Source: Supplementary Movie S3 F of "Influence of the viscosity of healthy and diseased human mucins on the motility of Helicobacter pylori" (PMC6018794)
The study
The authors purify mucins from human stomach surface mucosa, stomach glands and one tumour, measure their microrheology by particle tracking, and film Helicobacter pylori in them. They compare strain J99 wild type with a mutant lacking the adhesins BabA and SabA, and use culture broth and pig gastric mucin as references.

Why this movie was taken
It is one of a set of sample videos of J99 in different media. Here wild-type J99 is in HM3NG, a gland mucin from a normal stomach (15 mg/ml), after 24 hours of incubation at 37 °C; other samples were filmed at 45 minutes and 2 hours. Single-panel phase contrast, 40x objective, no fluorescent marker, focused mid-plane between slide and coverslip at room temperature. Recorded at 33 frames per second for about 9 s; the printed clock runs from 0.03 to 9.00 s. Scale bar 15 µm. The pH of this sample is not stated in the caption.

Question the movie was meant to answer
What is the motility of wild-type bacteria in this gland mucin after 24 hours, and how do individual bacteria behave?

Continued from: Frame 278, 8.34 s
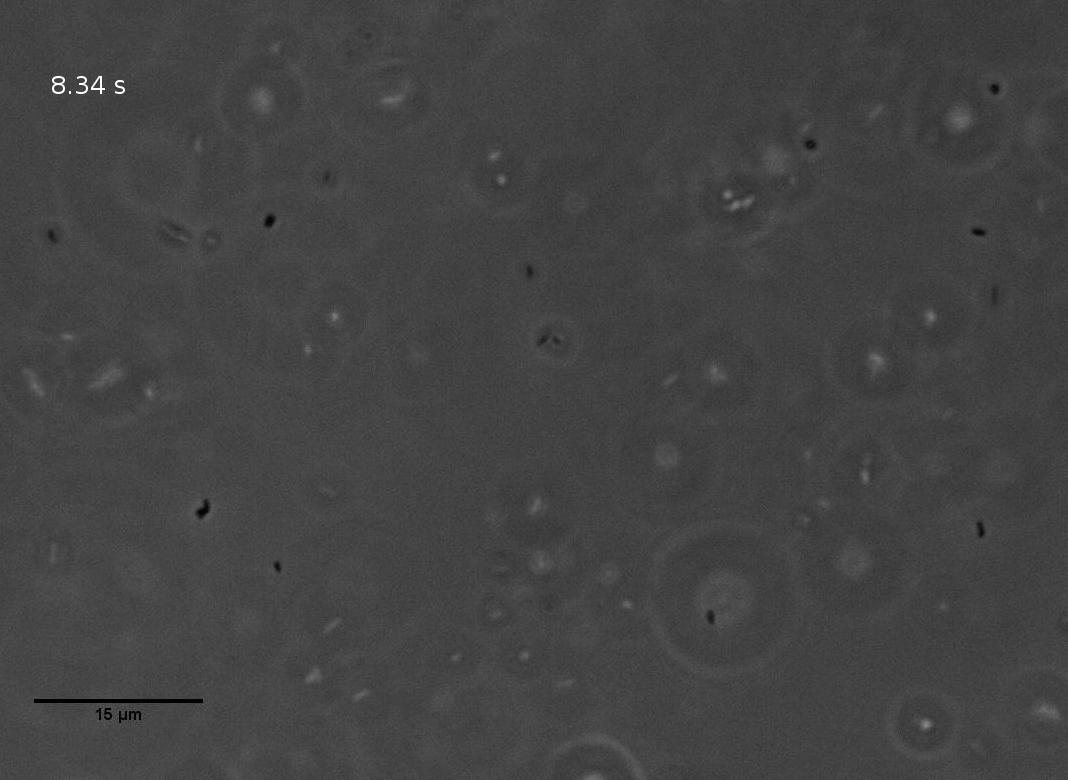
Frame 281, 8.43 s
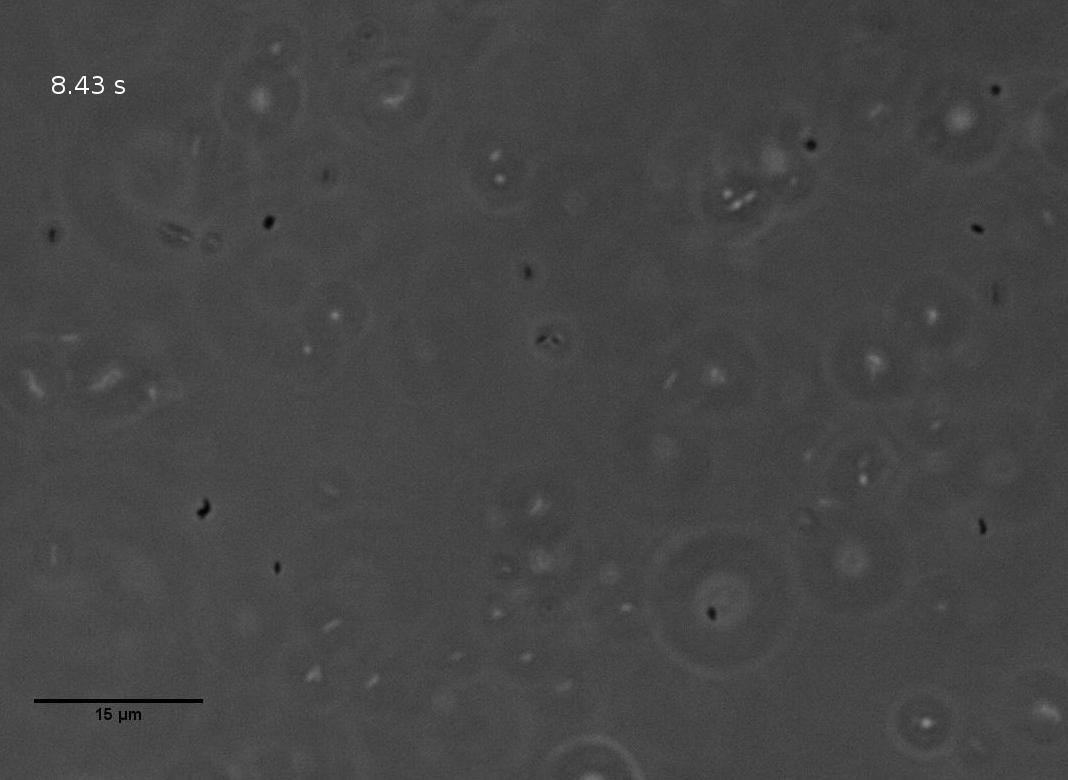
Flagellar swimming is still widespread outside the focal plane, and two more pale cells join the probable swimmers. One on the right, between the ringed cells, advances about 1.4 µm in 0.09 s (near 15 µm/s), brightening as it changes depth. Another near the upper right edge covers slightly less in the same time. Their steps share one heading and the resident cells nearby hardly shift, so thrust explains them better than flow, though both tracks are short.

The rod from the bottom edge adds about 1.6 µm, holding near 17 µm/s, and the swimmer above the large ringed cell keeps its 8–9 µm/s. The small cell left of centre moves on about 0.9 µm along its established heading while fading, as expected of a swimmer travelling away through the depth of the mucin.

Most focused rods again only turn or shift within about 0.4 µm. Near the right edge, one swings by tens of degrees and another dims, probably drifting or tilting out of focus.

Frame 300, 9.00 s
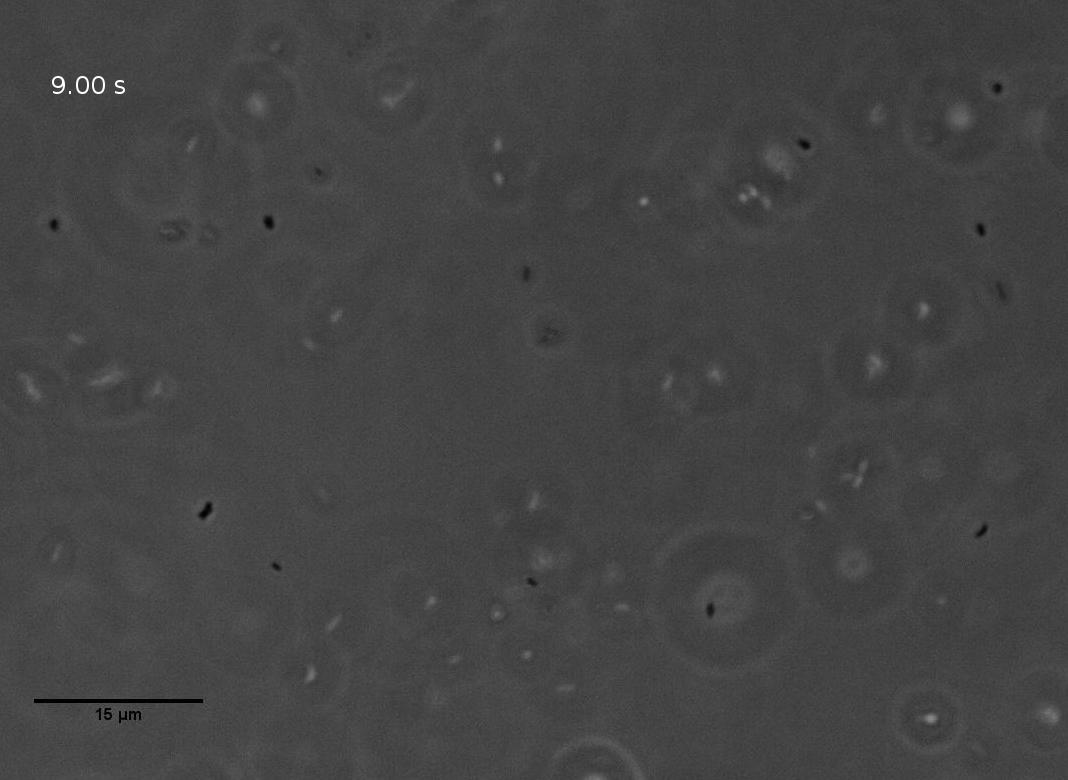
Thrust persists to the end of the record, and motile cells still move freely among non-swimming neighbours. The rod from the bottom edge covers about 8.7 µm in 0.57 s, near 15 µm/s, and the swimmer above the large ringed cell holds 8–9 µm/s. The pale cell on the right travels about 7.5 µm, near 14 µm/s, until it overlaps a resident pair. Another, in the upper right, covers about 4 µm in 0.3 s before overlapping a pale rod. Neither overlap establishes binding, since depths may differ. A small dark rod in the lower central group sharpens while shifting about 2.7 µm, perhaps swimming slowly.

Most sharply focused rods still only turn or shift slightly, and the resident profile beside the left clump remains in place. Over the whole record these non-swimmers spread in proportion to time, at about 0.1 µm²/s, which argues against tight cages or short tethers and favours idle motors, although long, flexible tethers remain possible. After 24 hours, this gland mucin therefore supports sustained swimming at roughly 8–20 µm/s in a minority, with occasional pauses and reversals, and uniform gel trapping is unlikely.

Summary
Wild-type H. pylori after 24 hours in this gland mucin is a mixed population: a swimming minority among cells that mostly jiggle and turn. Known polar flagella, unresolved here, presumably push the swimmers, because they take different headings while their neighbours stay put. A central cell moved slowly along one heading from the start, was clearly swimming by 1.65 s, and kept about 8–12 µm/s on a curving path until it left focus near 4.05 s.

One curved rod can be followed from 0.60 to 7.47 s. It ran in at about 10 µm/s, changed direction three times between 1.71 and 2.6 s without turning round, paused for 2.4 s, then restarted at 5.16 s and ran more than 25 µm at about 15 µm/s. Another swimmer reversed at about 4.95 s and then paused. Many later swimmers travelled outside the focal plane, some nearly along the viewing axis, at roughly 8–20 µm/s, and were still moving at 9.00 s. The mucin therefore yields to flagellar thrust, and uniform gel trapping is unlikely.

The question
The movie answers partly. It shows clearly that some wild-type cells still swim in this gland mucin after 24 hours, with smooth runs, occasional reversals and pauses. The best evidence is at 1.65–4.05 s (sustained run), 1.71–2.7 s (reversals), 5.16–7.47 s (restart and long run), and 6.99 and 9.00 s (persistent thrust). Swimmers passed close to others, and one passed along a clump, without being held.

The motile fraction stays uncertain because cells enter, leave and change depth; in pig gastric mucin about 20–25% of this strain was motile at pH 4.5–6 (PMC10673263). The study's supplementary table lists the wild type as immobile in this mucin at 45 minutes and 2 hours, and the adhesin mutant as swimming, so motility here suggests a recovery with time. This movie cannot show why: weaker adhesin binding, a changed pH or a changed mucin are all guesses.

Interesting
The curved rod's bend flipped about five to eight times a second while it swam, but stayed fixed or turned over about once a second during its 2.4 s pause. The motors had therefore probably stopped, rather than spinning against a tether. Confidence is moderate, since flagella are unseen. Test it by imaging labelled flagella and comparing pause lengths in the adhesin mutant.

A three-lobed clump in the upper right held its place to within about half a micrometre from 0.03 to 5.94 s, then moved about 3.5 µm by 7.44 s and another 2.6 µm by 9.00 s, while the large pale cell beside it barely moved. One motile member may have switched on and be towing the others. Confidence is moderate. Test it by three-dimensional tracking with labelled flagella.

The focused non-swimmers end only about 0.1–3.5 µm from where they began, yet their mean-squared displacement grows in proportion to time, at about 0.1 µm²/s, a few times slower than expected in water. Free diffusion in a viscous fluid with idle motors explains this better than tight cages or short tethers. Confidence is high for the spread, moderate for its cause. Test it with paralysed, adhesin-lacking cells and similar-sized beads.

